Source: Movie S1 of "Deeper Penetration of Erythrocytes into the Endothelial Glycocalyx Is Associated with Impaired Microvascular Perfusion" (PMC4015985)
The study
The authors image the small vessels under the tongue of 915 people aged 45 to 65 from a Dutch population cohort, without injecting any dye. Software measures the perfused boundary region (PBR), an estimate of how far red blood cells move sideways into the glycocalyx, the gel-like layer lining vessels, and also estimates of perfusion.

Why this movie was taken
It is one recording session from a participant with a high PBR (2.52 µm), chosen as an example to set beside a low-PBR participant (Movie S2). No treatment; participants had fasted and rested. Sidestream darkfield camera, green light (540 nm), 5x objective: haemoglobin in red blood cells appears dark on a pale tissue background; vessel walls and vessels without red blood cells are not seen. Single greyscale panel, 40 frames at 23 frames per second (under 2 s). The stated camera field is 950 × 700 µm; no scale bar or clock, and the exact scale of this file is unsure.

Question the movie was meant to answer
In a participant with this PBR, how do red blood cells fill and move through the microvessels?

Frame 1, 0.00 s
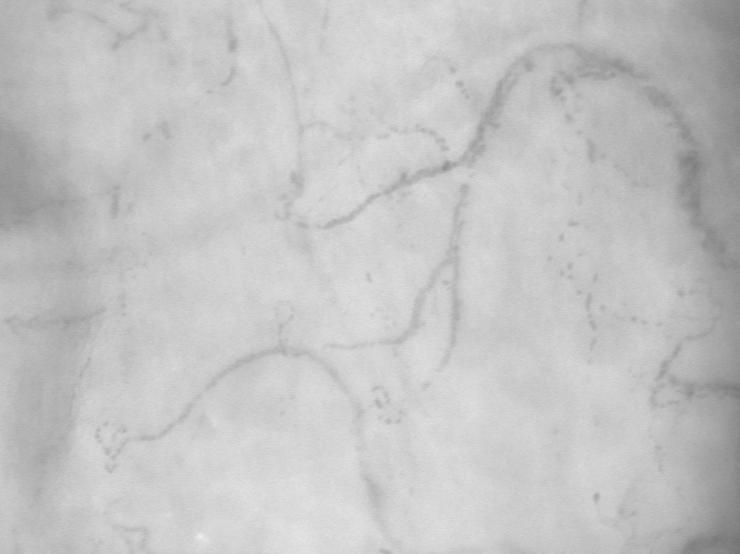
The vessels here are the microcirculation of the mucosa under the tongue: arterioles feed capillaries barely wider than a red cell, and these drain into venules. Because only haemoglobin makes contrast, each dark line is the column of red cells, not the vessel itself; the wall, the plasma and the glycocalyx lining the endothelium stay invisible. That gel of proteoglycans and hyaluronan normally keeps red cells off the wall. If it becomes more penetrable, cells stray further outward, which PBR estimates from variation in column width. The movie asks how cells fill and move through the vessels of a person with a high PBR.

At this moment filling is uneven. The large arching vessel, probably a venule since thin branches seem to join it, carries a broad column several cells wide, but one that is grainy, ragged-edged and paler in places, so cells are not evenly packed. Narrower vessels nearby hold smoother, continuous columns. In the capillaries inside the arch, red cells sit singly or in short trains separated by long plasma gaps, so parts of their course can only be inferred; small loops elsewhere are beaded too. This suggests low capillary haematocrit at this instant, though one frame cannot show flow direction or speed, or whether the gaps persist, and the glycocalyx's part in them remains untested.

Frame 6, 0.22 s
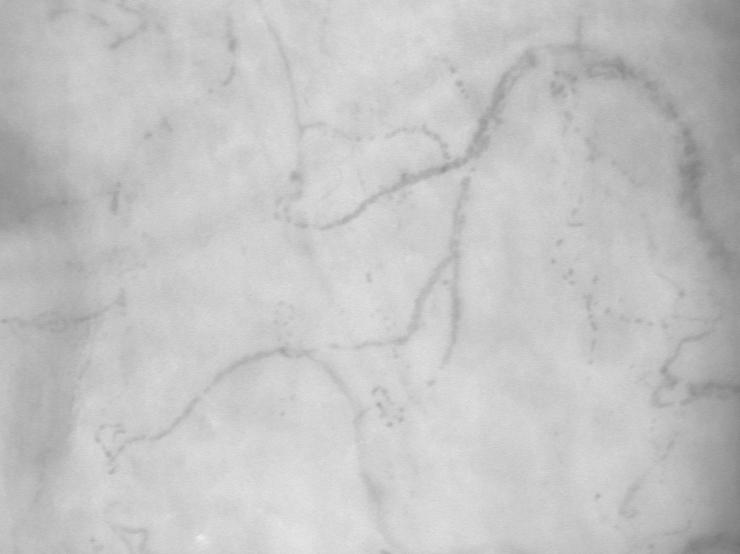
Red cells are already converging on the arch, which supports the venule reading. The forked vessel's column pushes its leading edge toward the arch at about 40 µm/s, the branch joining the near limb streams the same way at about 100 µm/s, and in the far limb cells leave the apex at 60 to 90 µm/s (taking the file to span the stated 950 µm field). Pale streaks divide the near limb's column lengthwise, probably plasma between incompletely mixed streams from these tributaries.

Inside the arch, the scattered cells advance together by only about a cell length, near 30 µm/s, so their plasma gaps travel with them. A short string of dark beads crossing their path stays fixed, as does the beaded row ending beside the near limb; these probably hold stalled cells. Elsewhere filling changes quickly: a thin column appears between the moving cells and the far limb, another strengthens below it, and the side branch reaching toward the lower curved vessel breaks from a nearly continuous column into short trains. Cells probably divide unequally at upstream branch points, as in model networks (PMC5114676). A leakier glycocalyx could contribute, but this movie cannot isolate it.

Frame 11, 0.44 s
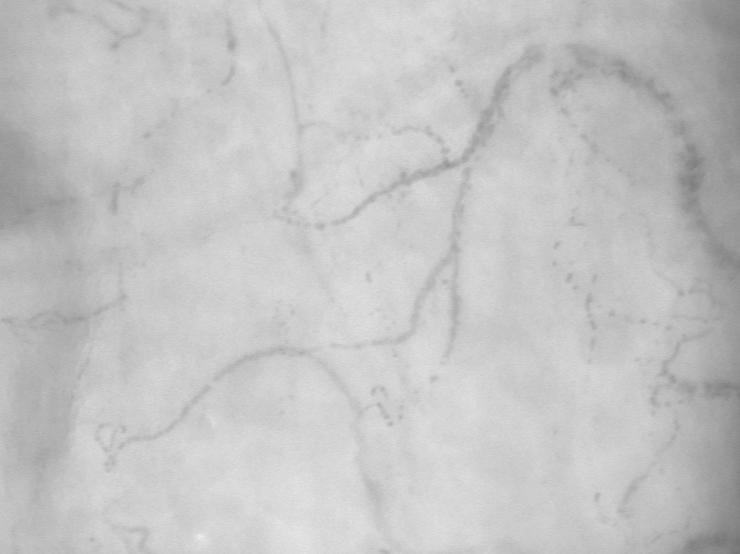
A plasma gap is passing through the arch's apex. The thin bridging column disappears first next to the near limb, at about 0.35 s, and then progressively farther along, so the pale stretch travels away from the near limb. Stationary cell beads nearby keep their contrast, so the gap is probably real rather than a loss of focus. The short branch above the apex dims too, although part of its contrast remains. Meanwhile the loose cells just inside the apex link up with the far limb, where upper cells run at about 115 µm/s: this limb collects several streams, so it stays filled while one of them carries plasma.

The forked vessel's leading column now closes its gap with the arch, delivering cells to the near limb.

The side branch toward the lower curved vessel refills to a thin, nearly continuous column, so its gaps were passing plasma rather than a lasting blockage. The scattered cells deeper inside the arch advance by another cell length or so, still near 30 µm/s, which makes this slow capillary flow rather than arrest. Uneven cell division upstream probably explains the passing gaps; the glycocalyx's share remains unresolved.

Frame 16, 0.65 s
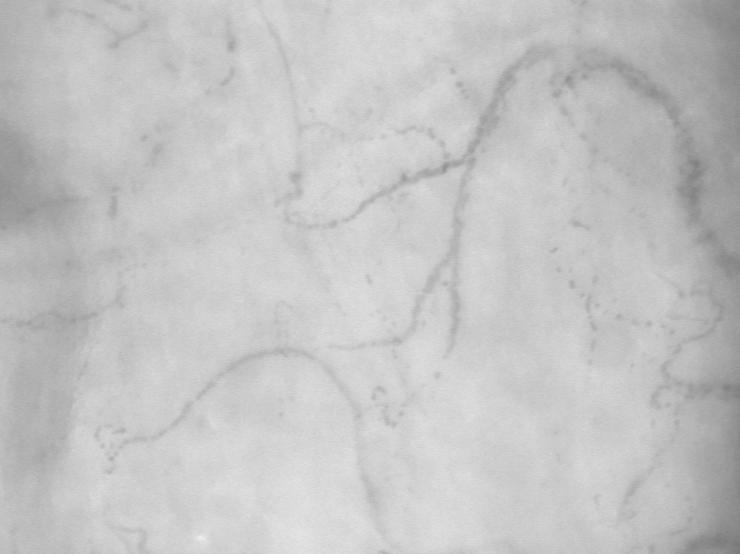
The plasma gap moves on through the apex and red cells re-enter behind it. The near limb's column advances across the pale stretch until it nearly meets the far limb, as expected if one connected vessel briefly carried plasma. Beyond the dense patch in the far limb, the column becomes narrower and broken, but the patch itself keeps moving downstream at about 75 µm/s. Cells higher up run at about 100 µm/s and slow on entering this stretch, so crowding here need not mean that the cells stick together; the vessel could widen or dip out of the focal plane.

Beside that limb, a small capillary loop progressively gains a thin, continuous column, showing that it was open but poorly filled. Deeper inside the arch, the scattered cells keep their order and move on by about a cell length. A small clump at the top of their path begins to draw out around the bend into the other of two parallel paths, so cells are being divided between two routes that rejoin below. Pressure differences and unequal cell division at such branches probably explain the uneven filling; a glycocalyx effect remains untested.

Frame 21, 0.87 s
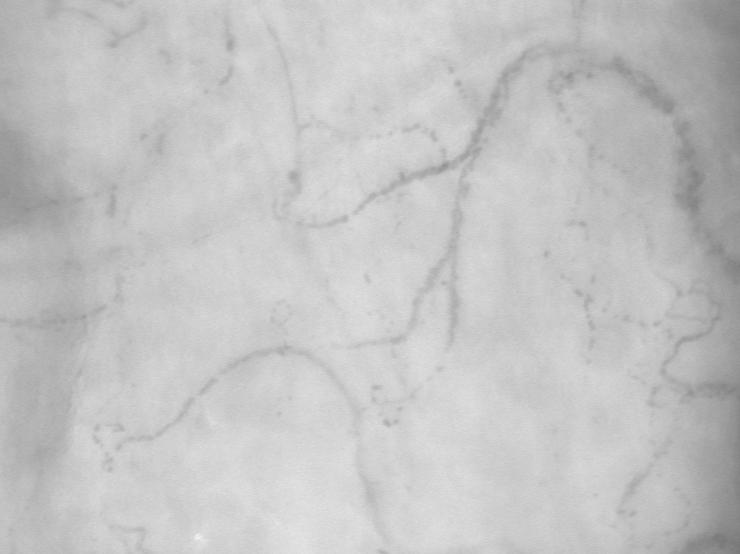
Flow quickens in the capillaries inside the arch. Cells that had been advancing at about 30 µm/s speed up from roughly 0.7 s to about 75 µm/s, and they do so together in both parallel paths and beyond their junction. A shared rise in driving pressure, or less resistance on this route, would do that. Cells in the upper far limb also quicken, to nearly 120 µm/s, which fits a pressure pulse, although no heartbeat was recorded.

The arch's apex is carrying red cells again: a thin column joins the limbs from about 0.74 s, and the short branch above, which sends cells down into the apex, begins to darken. In the far limb the column becomes lumpier, with a pinched, paler stretch between two dense clusters. Both clusters travel downstream, the upper one faster, so the gap between them shortens as cells enter the slower stretch.

Below the small loop, the winding vessel that drains it and the deep capillaries holds a more continuous column. A broken string of cells also appears between the small tuft and the end of the forked vessel, and its cells travel toward the fork, so the tuft probably drains that way. Glycocalyx involvement remains untested.

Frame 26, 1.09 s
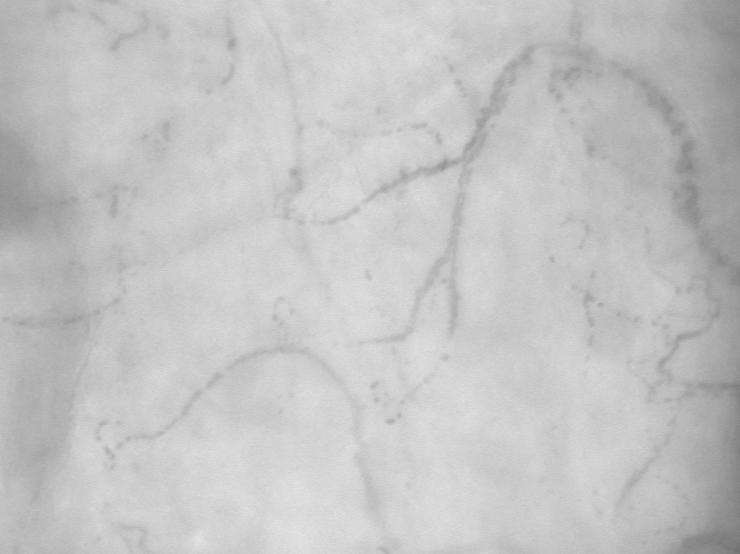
A pulse of faster flow passes through the vessels draining toward and along the arch. Cells in the upper far limb reach about 130 µm/s near 1.0 s, those trailing in the straight prong of the fork about 65 µm/s, and the coiled capillary just inside the apex, almost still at about 0.6 s, runs at about 50 µm/s. The upper far limb and the coil both had an earlier, smaller rise roughly 0.7 s before, an interval that would suit a heartbeat. A slight jolt of the image near 1.05 s may blur the exact peak.

The upper dense cluster gains on the one ahead, and the pinched plasma gap shortens while the column behind becomes narrower and paler. The lower cluster keeps moving at roughly 75 µm/s, so the faster cells upstream are bunching against a slower stretch of vessel, with no fixed blockage. A pale lengthwise streak still splits the near limb, consistent with incompletely mixed streams.

In the deep capillaries, cells now advance about two cell lengths in this interval, faster than before. Supply shifts elsewhere: the side branch's far end thins to beads as its column's tail moves toward the fork, and part of the small loop fades. Nothing here isolates a glycocalyx effect.

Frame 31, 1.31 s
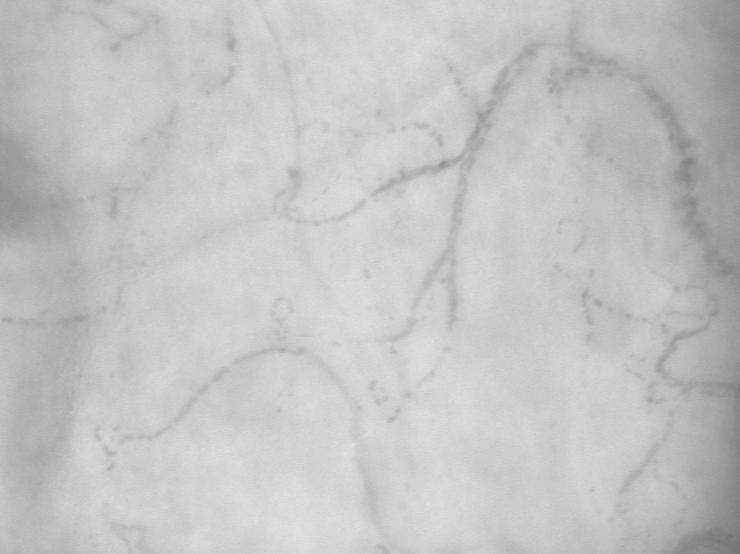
The far limb's clusters keep moving downstream at about 75 to 85 µm/s, and the lower one spreads into the stretch beyond, leaving a more even column. The upper cluster follows and slows as it reaches the same stretch. Groups of cells thus bunch and loosen while flow continues. Different speeds along the vessel can explain this; weak aggregation is possible, but no clump stays fixed as cells pass around it.

After the surge, cells in the beaded capillary above the near limb's tributary, in the coil and in the upper far limb slow again. In the tributary itself, a clear plasma gap between two red-cell columns moves steadily toward the arch. The side branch behaves alike: its column thins at the far end and a pale break at its bend travels toward the fork. These gaps are carried by the flow.

The ringlet above the lower curved vessel becomes a fuller ring with a beaded stalk, its cells passing around it one way, as in a capillary hairpin. The cross-connection in the small loop, faintly visible from about 0.3 s, becomes clearer. Inside the arch, cells advance about two cell lengths. Filling stays intermittent, and the glycocalyx's role remains untested.

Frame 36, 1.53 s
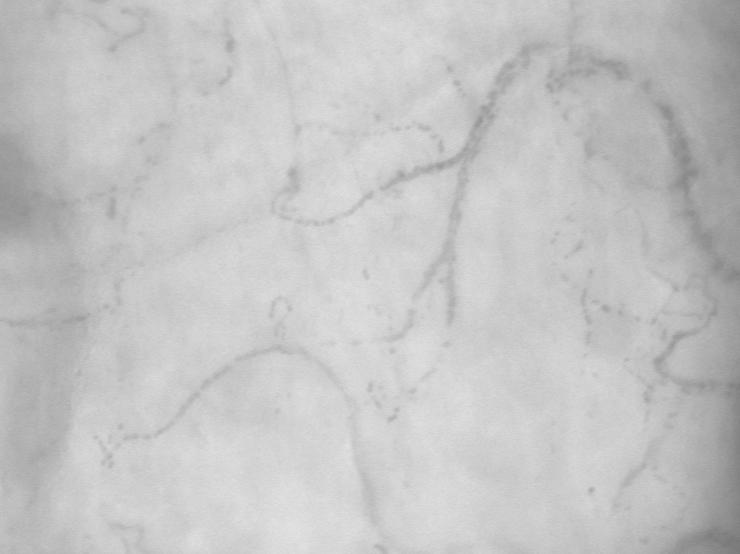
Plasma gaps are being carried along with the red cells in the arch's far limb. Just past the apex, the column thins and breaks from about 1.44 s, leaving a pale stretch crossed by only a few cells, and a new gap also opens in the apex bridge. Downstream, the dense group has a sharper trailing edge and keeps moving. A gap behind a moving group probably reflects intermittent supply where the apex streams converge; a fixed obstruction fits less well. In the tributary and side branch, too, the pale gaps keep moving toward the arch.

Deep inside the arch, red cells now travel at about 75 to 80 µm/s, as fast as cells in the slower part of the far limb. The sparse filling here therefore no longer means slow flow: few cells enter, but those that do pass quickly. The fixed bead string crossing their path still does not move.

The beaded capillary above the tributary becomes a nearly continuous thin line back to the thin vertical vessel. Its cells move from that side toward the arch, so the vertical vessel probably supplies it. The segments around the small loop also gain cells, while the ringlet loses part of its circle. These changes cannot show how much the glycocalyx contributes.

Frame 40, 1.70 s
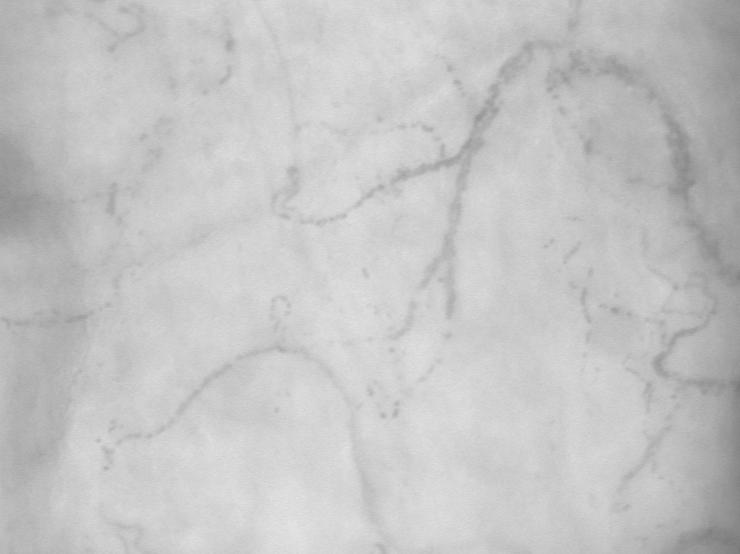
Red cells follow the dense group into the slower part of the arch's far limb. The plasma gap behind that group still holds only a few cells at 1.61 s, but by 1.70 s a thin, nearly continuous column spans it. The group's downstream edge seems to stay near the point where a faint side capillary meets the limb, yet cells within the group keep moving at about 75 µm/s, so a paler stretch there may mark plasma entering from that branch or a bend in depth. A standing clot or aggregate fits poorly.

Deep inside the arch, the largest cell of the beaded string advances one to two cell lengths, at about 75 µm/s, toward the winding vessel that drains past the small loop. Cells in the straight prong, the beaded capillary and the near limb's tributary have quickened again, about 0.7 s after the last surge, which strengthens the idea of a pulse.

Capillary supply still alternates: the ringlet's circle refills as the side branch's column breaks up. In under 2 s, most visible cells kept moving, slowly and in step with a pulse, through sparsely and intermittently filled vessels, beside two short rows that never moved. One recording cannot tie that pattern to a more penetrable glycocalyx.

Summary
Red cells and plasma move through this sublingual network as an uneven mixture, and the arch is a collecting venule. Its tributaries, including the forked vessel, the branch joining the near limb, the coiled capillary and a short branch at the apex, all carry cells toward it, and the far limb carries them away from the apex at about 60 to 130 µm/s (if the file spans the stated field). The forked vessel's column closes its gap with the arch by 0.44 s, while the straight prong's tail follows by about 55 µm through 1.70 s. Plasma gaps travel with the cells: one crosses the apex from about 0.35 s and is refilled by about 0.74 s, and others move along the tributary and the side branch. Dense groups in the far limb bunch where flow slows, but keep moving. Deep inside the arch, sparse cells advance at about 30 µm/s at first, then quicken together from about 0.7 s to 75 µm/s. Two short beaded rows never move.

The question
Largely. In this participant, red cells fill the microvessels patchily: singly or in short trains in many capillaries, and in larger columns with uneven packing and passing plasma gaps. Movement is continuous in most vessels that could be followed, at roughly 25 to 130 µm/s, with apparent arrest only in the two fixed rows. Automated tracking gave sublingual capillary means of about 330 to 370 µm/s in cardiac-surgery patients (PMC6584696), so flow here looks slow, though the scale is unsure and vessels differ. The low-PBR recording shows more vessels and fuller columns, but also wider vessels, so one field from each person is not a controlled comparison. In other patients, lower red-cell filling went with higher PBR (PMC5813422). This movie does not show the glycocalyx or the vessel wall and cannot say whether a more penetrable glycocalyx causes sparse filling.

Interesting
First, the deep capillaries more than double their speed within about 0.2 s, and both parallel paths do so together. I am confident of the change. A pressure pulse or a drop in resistance on that route could cause it; longer recordings with a pulse trace would separate a heartbeat from vasomotion.

Second, cells in several vessels speed up and slow down with rises about 0.7 s apart, for example in the beaded capillary and the coil. This fits a pulse reaching the capillaries and venules. Confidence is moderate, because the movie holds only two or three cycles and the image jolts slightly near 1.05 s. Simultaneous electrocardiography would test it.

Third, far-limb cells run faster above than in the dense stretch, so groups bunch without stopping. A wider lumen, a dip in depth or inflow from the side could explain this; reversible aggregation is possible but not needed. Imaging at several focal depths, with blood aggregation measured, would decide.

